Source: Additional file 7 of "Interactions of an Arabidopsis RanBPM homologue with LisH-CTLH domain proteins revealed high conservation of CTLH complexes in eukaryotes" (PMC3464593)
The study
The authors identify AtRanBPM (At1g35470), a plant protein with SPRY, LisH, CTLH and CRA domains, and characterise it by sequence analysis, cell fractionation, purification of its binding partners, and microscopy in cultured cells and seedlings.

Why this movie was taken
It is part of the basic description of where the tagged protein is found in living plants. It shows root cells of an Arabidopsis thaliana seedling expressing GFP fused to AtRanBPM; the text cites it when describing differentiated root cells. Green is GFP fluorescence, reporting the fusion protein; there is no second marker. The caption names the fusion both GFP-AtRanBPM and AtRanBPM-GFP; the text and methods point to the N-terminal fusion, GFP-AtRanBPM. No treatment is mentioned. Single panel; scale bar 0.05 mm (50 µm). The frame interval and total duration are not given, many frames are repeats (about 21 distinct of 81), and the microscope mode used for this movie is not stated.

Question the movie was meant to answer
Where is the GFP signal in living root cells, and does its distribution change over time?

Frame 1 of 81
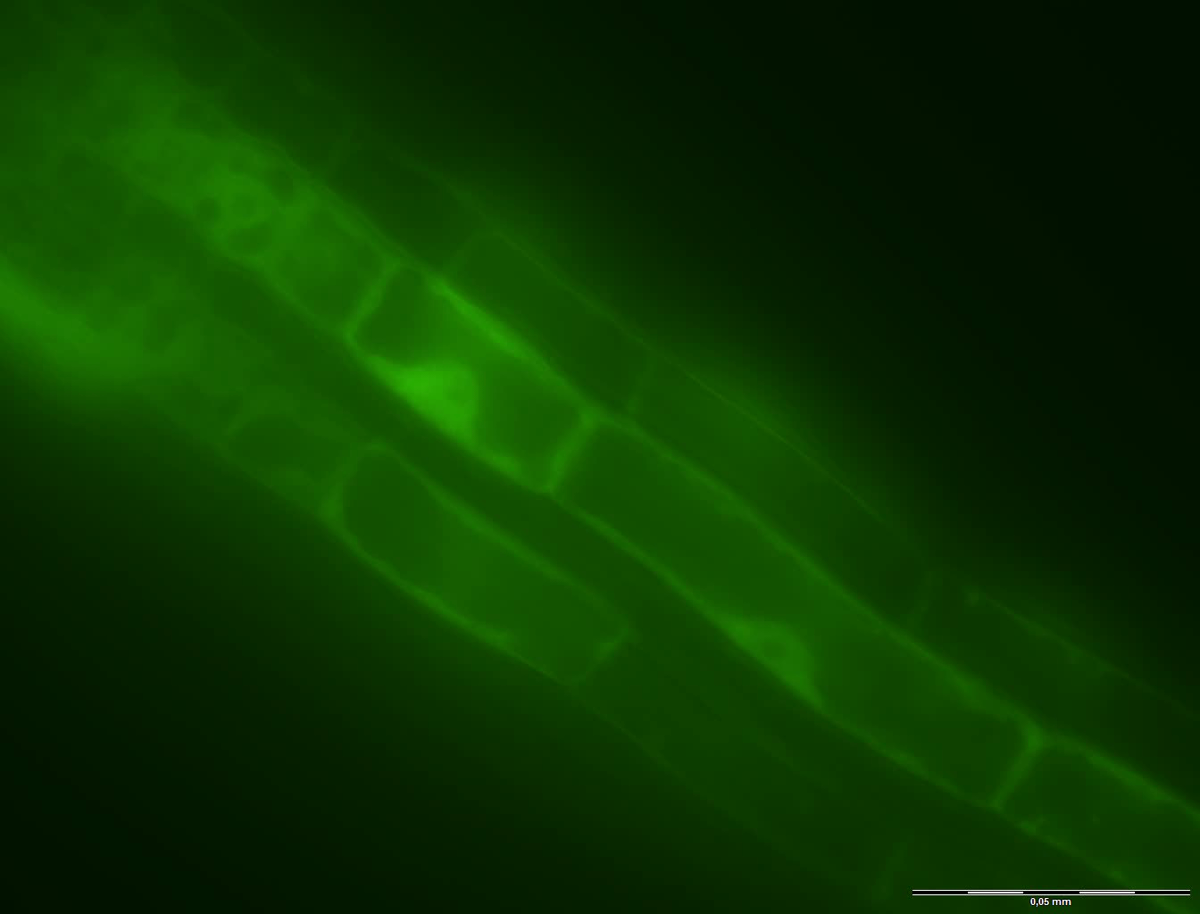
These are living Arabidopsis root cells in files leading away from a region of smaller cells, probably toward the root tip. As root cells elongate, their vacuoles expand and consolidate into one central vacuole, which drives expansion by turgor and squeezes the cytoplasm into a thin layer against the wall. GFP-AtRanBPM follows that layout. The signal outlines the long cells, one about 45 µm long and its neighbour about 100 µm, while their interiors stay dim, as expected if the vacuole excludes the fusion. Cells at the presumed younger end have a broader glow broken by several rounded dark spaces, probably smaller vacuoles.

In both of those long cells the cytoplasm thickens into a bright bulge against one side wall, probably the pocket holding the nucleus. Each bulge has a small dimmer spot, clear in the long cell and faint in the short one, and a younger cell has a similar ringed body among its dark spaces. A spot about 3–4 µm across could be a nucleolus excluding the fusion inside a labelled nucleus, or a small dim nucleus wrapped in labelled cytoplasm. Without a nuclear marker, and with out-of-focus haze, I cannot tell. The thin outlines likewise cannot distinguish cortical cytoplasm from plasma membrane.

RanBPM-type proteins in animals act as scaffolds in large CTLH complexes, and mammalian RanBPM occupies both nucleus and cytoplasm [PMC4319831]. In plant cells generally, actin and myosin keep cytoplasm streaming; later frames will test whether this pool flows, gathers into bodies or stays put.

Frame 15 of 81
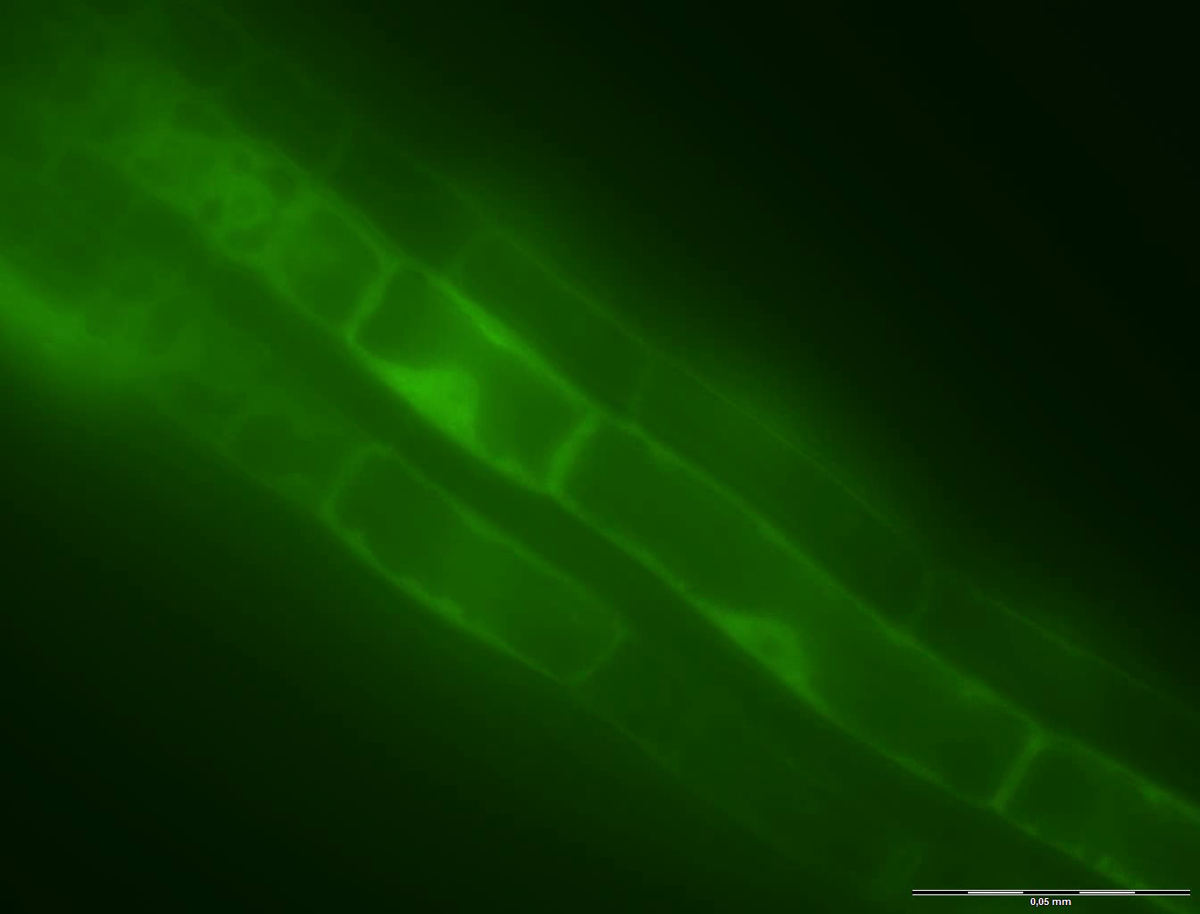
The thin layer of cytoplasm around each central vacuole is being rearranged while the cells keep their shape, so at least part of the GFP-AtRanBPM pool moves with it. In the next cell beyond the long one, three compact knots of signal, each about 3 µm across, stand along one side wall by mid-interval; by the end they are fainter and at altered positions. They are probably small heaps of cytoplasm, perhaps around organelles. In the shortest bright cell, the elongated streak on the wall opposite the presumed nuclear pocket has drawn into a more compact, lens-shaped thickening. Small bumps have come and gone along the sides of the long cell, and the outline of the cell in the adjacent file has become more uneven.

Thickness that shifts along a fixed wall fits mobile cytoplasm better than a uniform plasma-membrane coat, which narrows the ambiguity I left earlier. Actin–myosin streaming is the likely driver, though a slight focus change could add to the effect, and without a frame interval I cannot give a speed.

The presumed nuclear pockets stay in place, and the long cell's keeps its small dim centre.

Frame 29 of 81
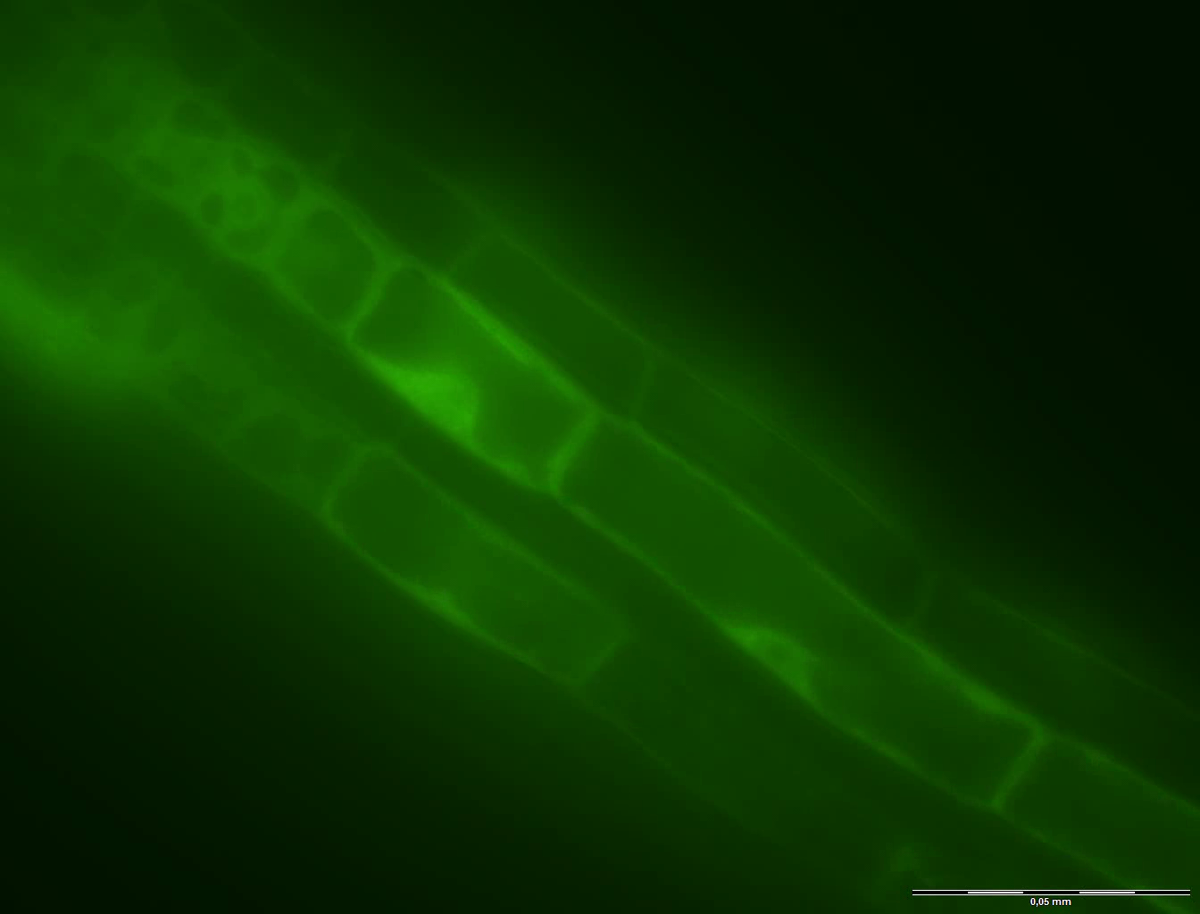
Cytoplasm is being redistributed within single cells, and GFP-AtRanBPM goes with it. In the long cell, the bump on the wall opposite the presumed nucleus, some 14 µm short of the end wall, gives way to a broad wedge that reaches into the far corner by frame 24. By frame 29 that wedge has already drawn back into a dense lens roughly 10 µm from the corner. A bump on the other side wall appears and disappears meanwhile, and the knots in the next cell are gone. In the short cell, the lens-shaped thickening has spread back into a thin streak, so its earlier compaction was reversible. These local, differently timed changes within fixed walls fit streaming better than a field-wide focus shift, although the sharper vacuole outlines in the younger cells suggest focus changed a little too.

The long cell's nuclear pocket flattens and grows a ragged peak toward the vacuole, and its dim centre shifts about 2 µm along the wall toward the far end, probably as the nucleus is nudged or its cytoplasm reshaped. The short cell's pocket barely changes, so a steady perinuclear or nuclear pool may coexist with the mobile one. No lasting compact bodies form; the accumulations look like cytoplasm piling up locally.

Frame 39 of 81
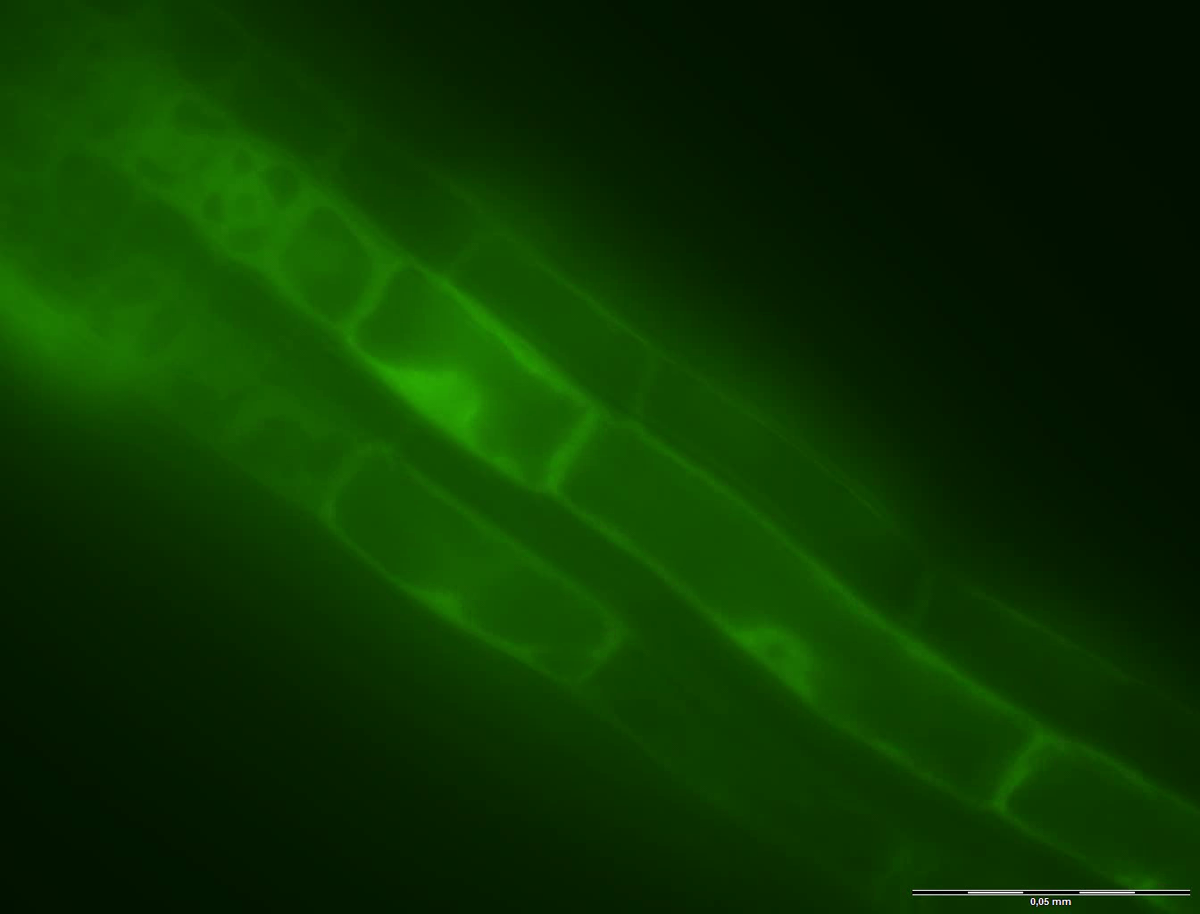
Cytoplasm keeps shifting around the central vacuoles and carries GFP-AtRanBPM with it. In the long cell, the dense lens near the far end has flattened into a more even layer along the same side, thickest farther back from the corner. Meanwhile signal builds on the end wall, first in the opposite corner and then along most of it. That wall is shared, so the gain may belong to either cell. A new patch also appears on the side wall of the next cell in the file. In the short cell, the streak gathers again, and its thickest part shifts toward the far end. In the adjacent file, a thickening seen at the start re-forms on the outer wall near the far end, another accumulation that comes and goes.

The long cell's nuclear pocket stays put but rounds up again, so its flattening was temporary. Its dim centre, about 3 µm across, remains ringed by signal. That size would suit a nucleolus inside a labelled nucleus, but cytoplasm around a small dim nucleus remains possible.

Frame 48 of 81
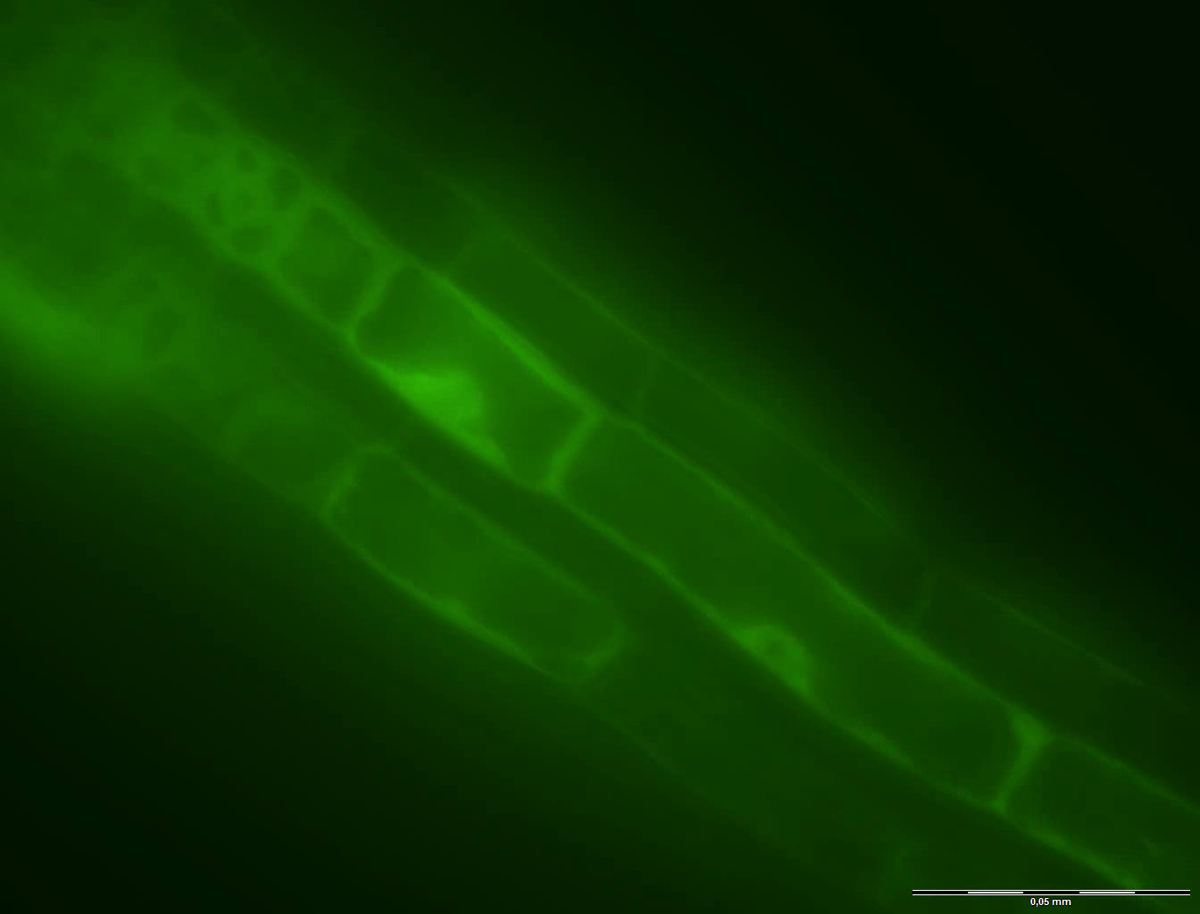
Streaming cytoplasm in the long cell is now piling up at its far end, taking GFP-AtRanBPM with it. The thickened layer on the side wall opposite the presumed nucleus first extends toward the end wall, then a wedge fills that corner, as it did around frame 24. It lies inside the long cell and rounds off the corner of its vacuole. Corners may be places where flow turns and cytoplasm collects, though no tracked particle confirms a continuous route.

The next cell is active too: the patch on its side wall has become a streak running back toward the shared wall, and a film briefly spans its own corner there. Some of the end-wall signal is therefore probably its cytoplasm.

In the short cell, the compact end of the streak spreads out again while a small bump beside the nuclear pocket grows and joins it as a distinct thickening. These opposite changes suggest redistribution rather than a uniform gain in protein; slight refocusing contributes in the younger cells.

The long cell's pocket stays in place and keeps its dim centre and brighter surround. That persistence modestly favours a labelled nucleus with an excluded nucleolus, but does not prove it.

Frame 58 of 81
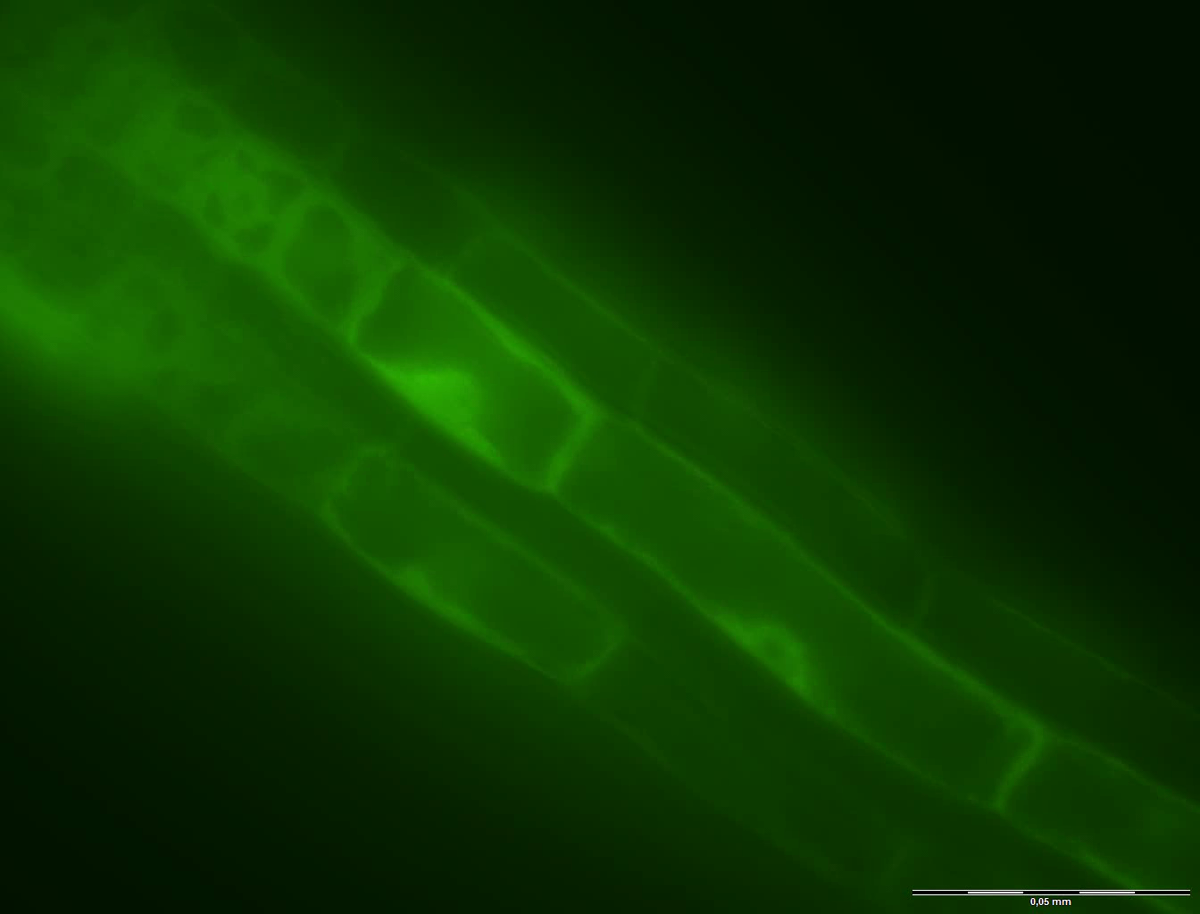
Cytoplasm that had gathered in the far corner of the long cell drains away, and most of the GFP-AtRanBPM there leaves with it. The wedge persists for most of the interval, then thins, leaving a short projection curling from the corner toward the vacuole. This is the second time that corner has filled and emptied, which fits a place where streaming cytoplasm collects temporarily rather than a site where the fusion is anchored. In the next cell, the side-wall streak draws into a compact knot and then smears out again.

In the cell of the adjacent file, a rounded bump forms on the outer side wall, nearer the younger end than the earlier thickening. It could be cytoplasm that travelled there or a separate accumulation. In the short cell, the streak opposite the nuclear pocket gathers again, now nearer mid-cell.

The cell just younger than the short one gains a diffuse patch in one corner beside the shared wall, and its vacuole looks rounder where that cytoplasm cuts the corner, perhaps partly from refocusing.

The long cell's pocket stays put, but a tail of cytoplasm now extends from it along the wall toward the younger cells. Its dim centre remains ringed by signal, so a nucleolus within a labelled nucleus is still possible.

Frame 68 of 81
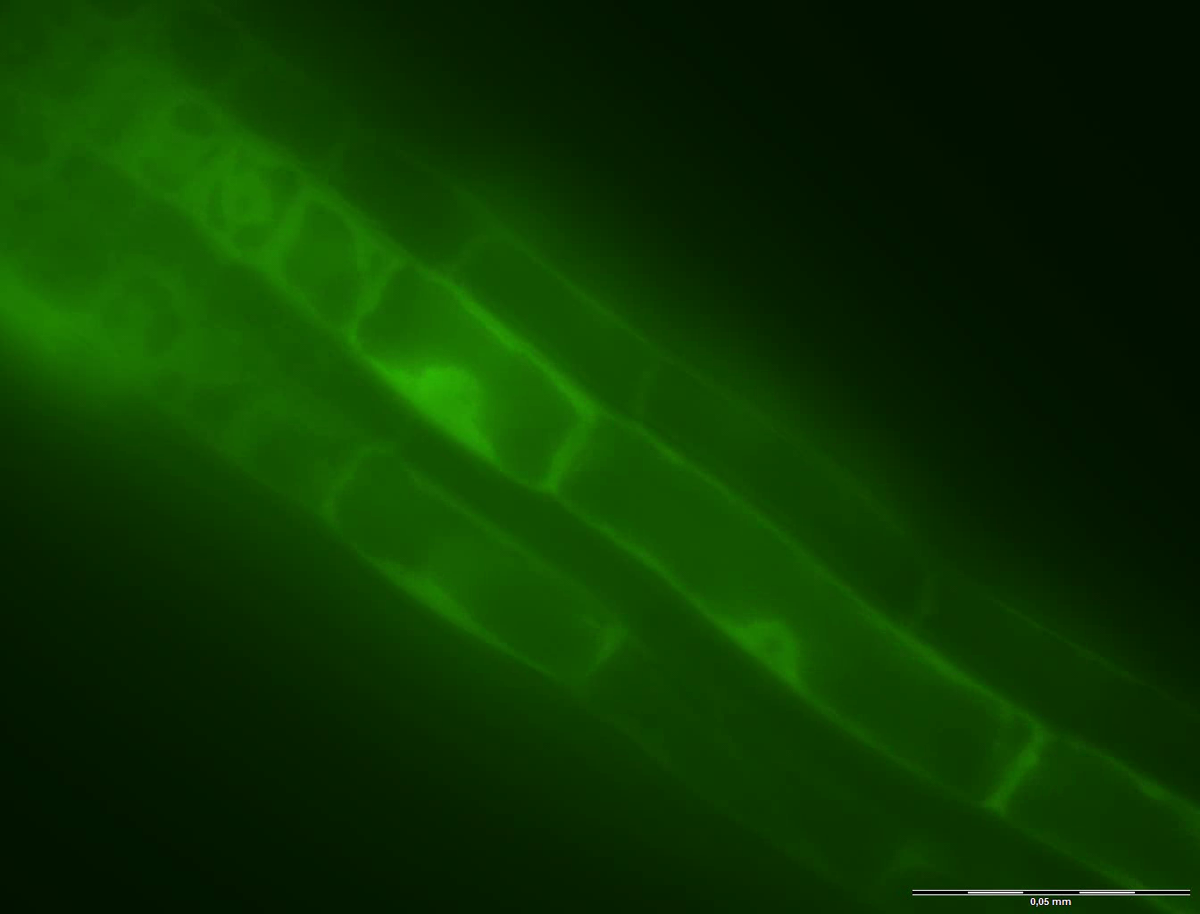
Cytoplasm at the far end of the long cell is taking on a new shape, and GFP-AtRanBPM marks it. The short projection at the corner grows into a hook and then a thin strand bridging toward the end wall, with a small dim pocket behind it, probably a lobe of the vacuole. This looks like a short transvacuolar strand, a cytoplasmic thread through the vacuole that actin usually supports, though a cytoplasmic sheet seen edge-on is possible. The younger cell beside the short one makes a similar change: its diffuse corner patch narrows into a curved strand cutting off a small dim compartment. Matching changes in two cells make strand formation plausible, but a focus shift could also bring existing strands into view.

The end wall's lining also becomes thicker and lumpy, and a patch later appears on the side wall of the next cell. In the adjacent file, the rounded bump lengthens into a streak while signal gathers at the far end. This again fits mobile cytoplasm.

The long cell's pocket becomes more compact but keeps its place and dim centre, so the steadier pool there persists.

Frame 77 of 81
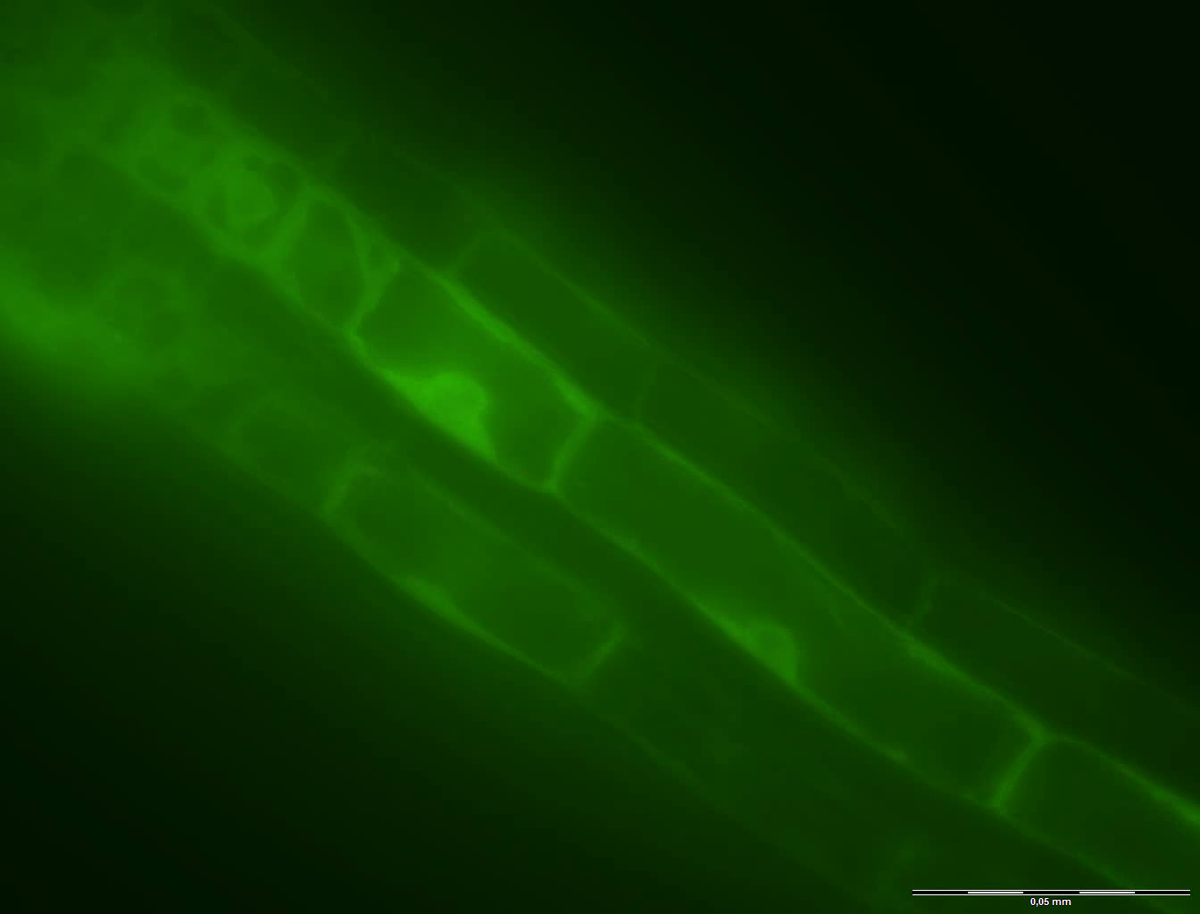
The thin strand near the long cell's far end did not last: it is gone by mid-interval, probably merged back into the cytoplasm lining the wall or shifted out of focus. Signal then thickens where the end wall meets the nuclear-side wall, and by now the end wall is thinner and more even again. Meanwhile a streak of cytoplasm has formed on the side wall opposite the nucleus, and the next cell's side-wall patch has become a longer streak farther from the shared wall. The younger cell's curved strand, in contrast, persists and sharpens. GFP-AtRanBPM therefore keeps marking accumulations that come and go, as expected if streaming carries it.

In the short cell, the streak opposite the nuclear pocket splits into two thickenings, one toward the younger half of the wall and one near the far corner. In the adjacent file, signal fades at the far end and builds at the younger end, though refocusing could contribute.

Both nuclear pockets remain at their walls. The short cell's rounds up and shows a bright vacuole-facing rim around a dimmer interior several micrometres wide, which would suit labelled cytoplasm around a more weakly labelled nucleus. The long cell's dim centre fades almost into its surround, so the nucleolus reading gains no support here.

